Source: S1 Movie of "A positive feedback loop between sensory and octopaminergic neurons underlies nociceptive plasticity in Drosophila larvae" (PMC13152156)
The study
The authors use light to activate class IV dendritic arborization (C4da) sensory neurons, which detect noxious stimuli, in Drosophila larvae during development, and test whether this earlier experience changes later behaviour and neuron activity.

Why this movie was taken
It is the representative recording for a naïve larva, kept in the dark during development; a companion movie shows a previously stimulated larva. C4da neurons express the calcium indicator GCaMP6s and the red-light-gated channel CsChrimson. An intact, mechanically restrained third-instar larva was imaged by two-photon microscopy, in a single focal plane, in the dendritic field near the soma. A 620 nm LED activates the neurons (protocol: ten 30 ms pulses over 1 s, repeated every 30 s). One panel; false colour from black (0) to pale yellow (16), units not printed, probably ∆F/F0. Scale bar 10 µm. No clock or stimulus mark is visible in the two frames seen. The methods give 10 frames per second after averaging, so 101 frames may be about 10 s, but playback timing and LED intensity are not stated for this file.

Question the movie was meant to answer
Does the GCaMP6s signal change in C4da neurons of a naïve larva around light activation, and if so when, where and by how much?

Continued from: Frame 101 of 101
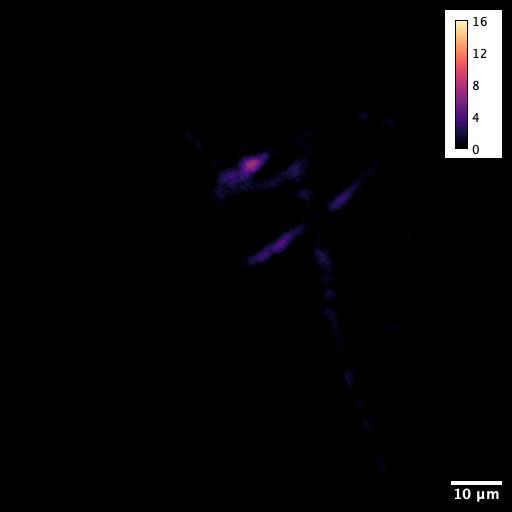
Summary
A C4da neuron detects noxious stimuli through dendrites beneath the epidermis. Here CsChrimson replaces the stimulus: red light depolarizes the membrane, probably opening voltage-gated calcium channels, and GCaMP6s brightens as it binds the calcium. In other work, heat-evoked calcium rises in C4da dendrites need the L-type channel [PMC4786431]; this movie does not identify the route. Through frame 25 the neuron rested, with the thick compartment at about 4–8 on the scale at its brightest and the dendrites at 1–4 or undetectable. The LED label covers frames 26–30. Calcium began to rise at frame 27 and clearly rose at 28 in many branches, with no outward wave resolved. It kept climbing to about frame 33, stayed near its maximum to about frame 41, with the compartment at 9–10 and the main dendrites at 5–7, and then fell gradually. About 40% of the rise remained at frame 59, a quarter at frame 72 and a tenth at frame 101. If the label spans the 1 s train, each frame is about 0.2 s: the rise takes about 1.2 s and the peak is halved about 4 s later. Published signal decay rates for this indicator family are 1–5 per second [PMC5138832], so slow unbinding alone probably does not set this decline; calcium itself probably clears slowly.

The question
Mostly yes. The signal rises with light activation and then reverses. Frames 1–25 show the baseline, 27–33 the rise, 33–41 the plateau, and about 42–101 a slow, almost complete recovery. The rise includes the thick compartment, the processes around the dark gap, the oblique dendrite, the long branch and fine side branches. The compartment's body gained about threefold, its lobe twofold and the oblique dendrite nearly threefold. The long branch and finer branches rose several-fold, from so near zero that a fold change means little. The signal keeps rising after the label ends, so LED leakage cannot explain it. Focus shifts, unprinted units and inferred timing make the amounts approximate. The companion recording from a stimulated larva has the label on the same frames and a clear rise at the same frame 28, with brighter dendrites and a faster fall, but one neuron of each kind in different fields cannot show what earlier stimulation changes.

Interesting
1. The tissue probably moves with the response. As the rise begins, the bright stretch of the oblique dendrite shifts several micrometres along its length and its segment beyond the long branch disappears; that segment returns gradually from about frame 66 to the end while other branches dim. It had already begun fading before the light, so slow drift contributes, but the abrupt change fits a light-evoked contraction. This could inflate some gains. I am confident of movement, but not of its cause. Volumetric imaging with a calcium-insensitive red marker, with and without muscle paralysis, would test it.

2. The oblique dendrite seems to meet or cross the long branch. Sister C4da dendrites normally avoid each other, so this could be a branch point, a crossing at another depth, or another cell's process. Its different course near the end of the movie is probably focus, so it does not settle the matter. Confidence is low. Single-cell labelling with a z-stack would decide.

3. Calcium stays high for about ten frames after the label disappears, probably 2 s, with a late gain, and fine or distal branches halve before the thick compartment (about frames 47–60 against 62–70). After-firing, store release, slow channel closure or indicator lag could prolong it, and faster clearance from small volumes could explain the order. The persistence is clear; the order is less so, because faint branches reach the detection limit early. Electrical recording, store blockers and a faster indicator would separate these.

